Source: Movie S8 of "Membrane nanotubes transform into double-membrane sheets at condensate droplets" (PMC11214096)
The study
The authors use cell-free giant unilamellar lipid vesicles filled with a dextran/PEG polymer solution. Raising the outside osmolarity draws water out; the solution inside separates into PEG-rich and dextran-rich liquids, and excess membrane is stored as thin nanotubes inside the vesicle. They study the shapes this membrane takes at the liquid-liquid interface.

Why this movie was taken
It is a close-up of nanotubes at the interface, at a site the authors call a nanotube knot (tubes entangled together), which the caption places at the centre of the frame. The membrane is labelled with the fluorescent lipid ATTO-647N-DOPE, shown in a black-red-yellow-white scale (brighter means more signal). These are repeated xz scans, i.e. vertical slices: x runs across, z is up-down. Left: confocal. Right: 3D STED, with finer axial resolution (about 110 nm). Scale bars 1 µm. The lipid mixture and osmolarity step of this vesicle and the time between frames are not stated; playback is 12 frames per second.

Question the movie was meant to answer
How are nanotubes arranged at a knot seen from the side, can individual tubes be resolved there, and does the structure change over time?

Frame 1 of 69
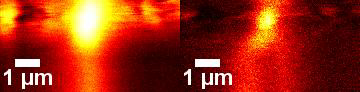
This is a cell-free vesicle whose single lipid bilayer, reported by ATTO-647N-DOPE, encloses two liquids, one PEG-rich and one dextran-rich. Osmotic water loss drove the polymers to separate and left the bilayer with more area than the shrunken volume needs. The vesicle stores that excess as inward nanotubes. In related PEG/dextran vesicles, polymer adsorbing unequally on the two leaflets is thought to favour such curvature, and tubes gather at the liquid-liquid interface because covering it lowers the interfacial energy. Here the question is how tubes stack where they entangle, and whether thermal motion or lipid flow rearranges them.

At this moment much membrane is concentrated at the knot: its signal far exceeds that of the adjoining interface, where weaker patches and a faint level band probably mark other tubes seen edge-on or in cross-section. Confocal merges the knot into one mass over a micrometre wide, whereas STED narrows it to a compact core with a dimmer, slanting extension beneath, suggesting that membrane leaves the interface plane. No individual tube is separable yet. The broad glow farther below may be axial blur rather than membrane, and one slice cannot distinguish tangled tubes from a small membrane bud or lipid aggregate.

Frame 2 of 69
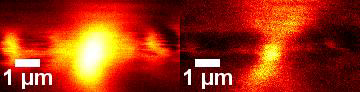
The knot and its neighbouring tubes keep their arrangement while the whole interface shifts about 1.4 µm along z and slightly sideways. The STED core, the faint level band and the weaker flanking patches all move by nearly the same amount, so this is probably refocusing, drift or vesicle movement rather than tubes sliding past one another. Sliding or untangling would have changed the distances between them. Keeping those distances fits tubes held at the liquid-liquid interface, but two scans cannot test how firmly.

The shift also brings the other side of the knot into view, where STED shows a broad glow about 1 µm from the core, opposite the slanting extension. This tilted hourglass weakens my earlier suggestion that membrane leaves the interface plane. Axial STED of a flat bilayer leaves weaker shadow images about 0.8 µm above and below it [PMC7231928], so both arms are probably mostly such residual light from a bright, membrane-dense knot. The core remains one compact spot, so the individual tubes inside it are still unresolved.

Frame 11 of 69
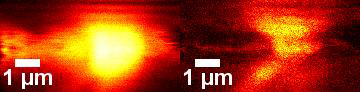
The knot holds for most of this interval, then rearranges or brings a different part of itself into the slice. Its STED core stays a single compact spot for several scans. Near the end a second confocal lobe flares beside the main mass for one scan, disappears, then returns, and only then does the STED core extend sideways along the interface into a level band about 1.4 µm long. Such a rapid gain, loss and gain suggests membrane moving in and out of the slice, although tubes spreading out of the tangle cannot be excluded.

The STED glow above is already broader than the core and brightens and widens a couple of scans before the core does. With no separate confocal counterpart it is probably residual axial light rather than a second layer, and part of it may come from the membrane just beside the slice that then enters.

The neighbouring patches change position and shape from scan to scan yet stay near the interface level. This corrects my view that their spacing was fixed: tubes probably fluctuate freely within the interface but rarely leave it. A thin STED line beside the knot fits a tube or tubes lying flat there.

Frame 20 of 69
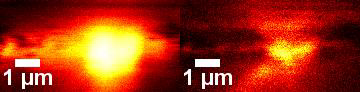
The knot's membrane redistributes without the knot coming apart. The core keeps a level band form through the first two-thirds of the interval, then within a couple of scans its STED signal concentrates into a brighter spot on one side, with a short arm rising obliquely from it. The confocal mass also becomes lopsided but stays about as large, so the tubes probably shift or reorient within the tangle, or slide through the slice, rather than leave it. The two-part core could be two tube bundles meeting, but single tubes are still not resolved.

The broad glow above the core fades just as the core brightens. Axial light from the core alone should have brightened with it, so my earlier reading is weakened: part of that glow may come from membrane just outside the slice.

Neighbouring tubes keep wandering: beside the knot, signal withdraws and returns, and the thin STED line breaks up and partly reappears. All this happens near the interface level, consistent with tubes that move along the interface while remaining bound to it.

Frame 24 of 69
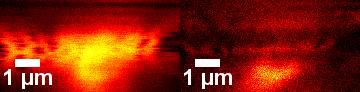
The dense part of the knot leaves this slice or loosens, leaving a thin sheet of tubes along the interface. STED shows the two-part core still compact in the first scan, then elongating downward, fading at interface level and leaving a patch roughly 1 µm below. A thin, dim line now runs through the former knot level for several micrometres, fitting tubes lying nearly flat in the interface.

Confocal membrane signal falls sharply but stays mostly at the interface, with only a tapering tail below. The whole knot therefore probably did not sink; it more likely slid or rotated sideways out of the slice. The lower patch lies about as far from the interface as the glow seen earlier above it, as residual axial light from membrane just outside the slice would. Some tubes dipping below the interface remains possible. The change is too abrupt for bleaching alone.

Beside the knot, a gap about half a micrometre wide opens between tubes and refills within a few scans, so these neighbours remain mobile, whereas my view of the knot as persistent now holds only up to this interval.

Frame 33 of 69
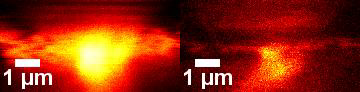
The knot comes back almost at once, so it had neither dispersed nor bleached. Its confocal signal surges within a scan, falls over the next few, then climbs again, while STED regains, loses and regains a core at interface level. This reversibility supports the tangle moving or turning in and out of the slice and weakens the idea that it loosened; thermal motion of tubes in the fluid interface probably drives it.

A STED patch about 1 µm below persists even in the dim scans, joined to the interface by a narrow neck, and merges with the core when it returns. Confocal shows no separate body there, so it is more likely residual axial light from a knot just outside the slice than tubes hanging below, though a few hanging tubes cannot be excluded. Individual tubes inside remain unresolved.

The thin STED line stays at the knot's upper edge, fitting tubes lying along the interface. On both sides of the knot, neighbouring tubes leave gaps up to about 0.9 µm wide and refill them within a few scans, so they remain mobile.

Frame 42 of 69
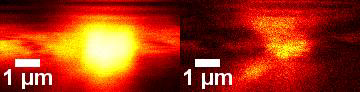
The knot stays in or close to the slice throughout this interval, and its tubes change arrangement rather than disperse. The confocal mass remains intense, changing from a two-lobed shape tapering downward to a broad, rounded one. In STED the patch below the interface first gives way to a wedge at interface level with two short upper arms, which persists for several scans and then merges into a level, slightly sideways-shifted core. Two bundles may be turning or sliding together, but no single tube is resolved.

Late in the interval, glow above the core strengthens and the lower slanting arm becomes a separate patch. Both lie about 1 µm from the core along z and neither has a distinct confocal counterpart, so residual axial light from membrane in or beside the slice is likely, weakening my suggestion of tubes hanging below.

On one side, neighbouring tubes withdraw, leaving a gap about a micrometre wide; membrane returns, thins and returns again, consistent with thermally driven movement along the fluid interface.

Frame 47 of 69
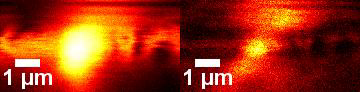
The knot's signal splits unevenly in this slice and condenses on one side, about 1 µm along the interface from where it was. Through the first scans it remains a broad mass with a level STED core. The confocal signal then separates into a bright lobe and a dimmer one; the dimmer lobe fades over the next two scans while STED retains one compact core under the brighter, which itself slides farther along. Two tube bundles may be parting, but a single elongated tangle that turns and slides so that less of its length lies in the slice would look much the same, and one plane cannot separate these. Single tubes remain unresolved.

Where the dim lobe was, small patches, one ring-like in confocal, alternate with membrane-poor gaps that appear in both channels. These could be a few tubes in cross-section or a loop. On the other side, a gap opens and refills.

The STED glow above does not follow the core but stays toward the vacated side, so it probably comes partly from other membrane beside the slice, not from the core alone. That favours the dim part having slipped just out of the slice rather than dispersed.

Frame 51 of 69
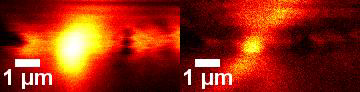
The knot stays quiet while the tubes beside it reshuffle. The STED core remains one compact spot that shifts only slightly, and the confocal lobe barely changes, so the bundle left after the split holds together over these scans. The glow above and the slanting arm below also keep nearly the same tilted layout around it, as expected if both are mostly residual axial light.

Where the dimmer lobe had been, the ring-like patch is gone by the next scan, so a stable loop now looks unlikely. Two upright confocal patches about 0.8 µm apart follow, and STED shows small, axially shorter spots at matching positions. These are the best candidates yet for tubes, or small bundles, crossing the slice, though the number in each is unknown. They then give way to a continuous stretch, with a faint line in STED, probably because tubes turned into the slice or others slid in.

A membrane-poor gap beside the knot widens, then narrows. On the other side, membrane withdraws, returns and withdraws again, all near interface level, which fits thermal wandering along the fluid interface.

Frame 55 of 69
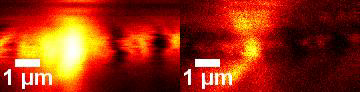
The knot probably gains membrane on one side while its core stays put. In confocal, the neighbouring stretch first refills its gap, then brightens into a shoulder more than a micrometre long that merges with the main mass, as if tubes slid in along the interface or turned into the slice. STED shows only weak, diffuse signal there, so this membrane is probably a loose or slightly off-slice group, not a second compact bundle.

The STED glow above drifts toward that same side although the core barely moves. This corrects my view that it simply reflects the core: it more likely includes light from the rearranging membrane around it.

On the other side, one patch resolves into two upright ones about 0.7 µm apart, matched by two STED spots. A broader patch follows, within which STED hints at two faint spots in the last scan. They may be tubes or small bundles in cross-section, but their identity cannot be followed between scans. Gaps there shift and reopen, fitting continued thermal wandering.

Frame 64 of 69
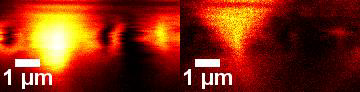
The knot takes in the membrane beside it, condenses, then loses its dense core from this slice. For several scans the STED core stays compact while the confocal shoulder remains attached. The two then fuse into one intense mass, and the STED core extends into a wedge toward the shoulder before rounding into a broader patch. The group I called loose therefore became compact or moved fully into the slice. Either tubes slid along the interface and joined, or one elongated knot turned more of its length into the slice; the scans do not decide.

In the last scan the STED core and the arm below it are gone, leaving a funnel of glow above. The confocal mass dims and tapers downward but remains, its peak about 0.6 µm toward the former shoulder. The knot probably turned or slid just out of the slice, as before, with the funnel mostly residual axial light from it. When the core was lost before, the glow remained below instead; the knot may now have left through the opposite face of the slice.

On the other side, separate patches merge into an uneven stretch, then split again. A gap nearly a micrometre wide opens, and beyond it a short, level STED streak fits a tube lying along the interface.

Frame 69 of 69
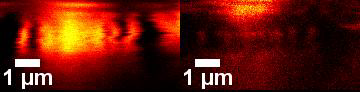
The dense part of the knot keeps moving out of the slice, leaving a looser band of tubes along the interface. The confocal mass loses its downward taper and dims into a level band over 2 µm wide. The STED funnel shrinks, briefly regrows with the taper, then shrinks to a patch above, as expected if most of it is residual axial light from a knot moving beside the slice. The interface also rises, by about 0.25 µm on one side, but the funnel's tip retreats by about 1 µm, so the rise alone does not explain its loss. A weak row of STED spots remains at interface level.

On both sides, narrow upright confocal patches match faint STED spots, including a pair about 0.7 µm apart, probably tubes or small bundles in cross-section. Their kinks and final hook change every scan. They probably record sideways thermal movement while the slice is being scanned, so the earlier ring-like patch need not have been a loop. A thin STED line farther out, 0.2–0.3 µm thick along z where confocal blurs it past 1.2 µm, fits a tube lying flat.

The movie thus shows a mobile, reversible tangle near the interface, with candidate tubes separable beside it but not inside its dense core.

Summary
Osmotic water loss leaves this cell-free vesicle with more lipid bilayer than its volume needs, and the excess is stored as nanotubes. In related PEG/dextran vesicles, tubes adhere to the liquid-liquid interface when both liquids partially wet the membrane, forming a thin, crowded layer there [PMC6465328]. ATTO-647N-DOPE reports where this membrane is. The time between scans is unknown, so times are frame numbers.

The knot begins as one compact STED core, and the whole interface shifts about 1.4 µm along z by frame 2. The core widens into a level band about 1.4 µm long by frame 11 and looks two-part by frame 20. Its dense part nearly leaves the slice by frame 24, comes and goes, and is back by frame 33. Its signal splits unevenly around frames 45–47, merges with neighbouring membrane between frames 55 and 63, then fades to a loose band by frame 69. The interface rises slowly by up to about 0.6 µm in the second half. Neighbouring tubes wander throughout, mostly near interface level. Thermal motion in the fluid interface is the probable driver; nothing here requires an active process.

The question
The movie answers this partly. Seen from the side, membrane at the knot is concentrated near one level, flanked by sparser tubes that appear to lie along the interface (frames 1, 20, 42). STED thins a flat-lying tube or tubes to 0.2–0.3 µm along z where confocal shows more than 1.2 µm (frames 64–69). Individual tubes are not resolved inside the dense core, even with STED. Beside it, narrow confocal patches with matching STED spots are candidate tubes or small bundles (frames 48–51, 53–57, 69). Tube stacking is not established: the STED signal above and below lies about 1 µm from the interface and has no separate confocal body, close to the 0.8 µm shadows known for axial STED [PMC7231928]. The structure in the slice clearly changes (frames 9–12, 20–34, 43–47, 56–69), but one slice cannot separate internal rearrangement from movement or rotation through the plane.

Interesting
First, the dense knot fades and returns (frames 20–34), so it is probably a lasting entanglement that moves rather than one that dissolves. In the authors' face-on scans of other knots, tubes stay bound at the knot while it drifts and their free segments fluctuate, which agrees. I am fairly sure of this for frames 20–34, less for the final fading, whose return is not seen. Fast volumetric STED could follow its total membrane signal, and photobleaching the knot would show whether lipid exchanges with neighbouring tubes.

Second, the knot's signal separates and rejoins within the slice (frames 43–47, 56–63). This could be bundles parting and meeting, but a single elongated knot turning and sliding would also do it; one of the authors' face-on knots is a bundle with a waist about 1 µm long and a third as wide. The STED glow brightened before the core widened and stayed behind when it shrank (frames 9–11, 45–47), which favours membrane crossing the slice. I lean toward one turning knot, with moderate to low confidence. Alternating xy and xz scans of the same knot, or sparse two-colour labelling of tubes, could distinguish these.

Third, neighbouring tubes open and refill gaps about 0.5–1 µm wide while staying near interface level, suggesting strong confinement along z but free movement within the interface. I am fairly sure of the mobility, less of the confinement, because axial blur hides small excursions. Fast xy and xz tracking at different interfacial tensions, with fixed-tube controls for drift, would test it.

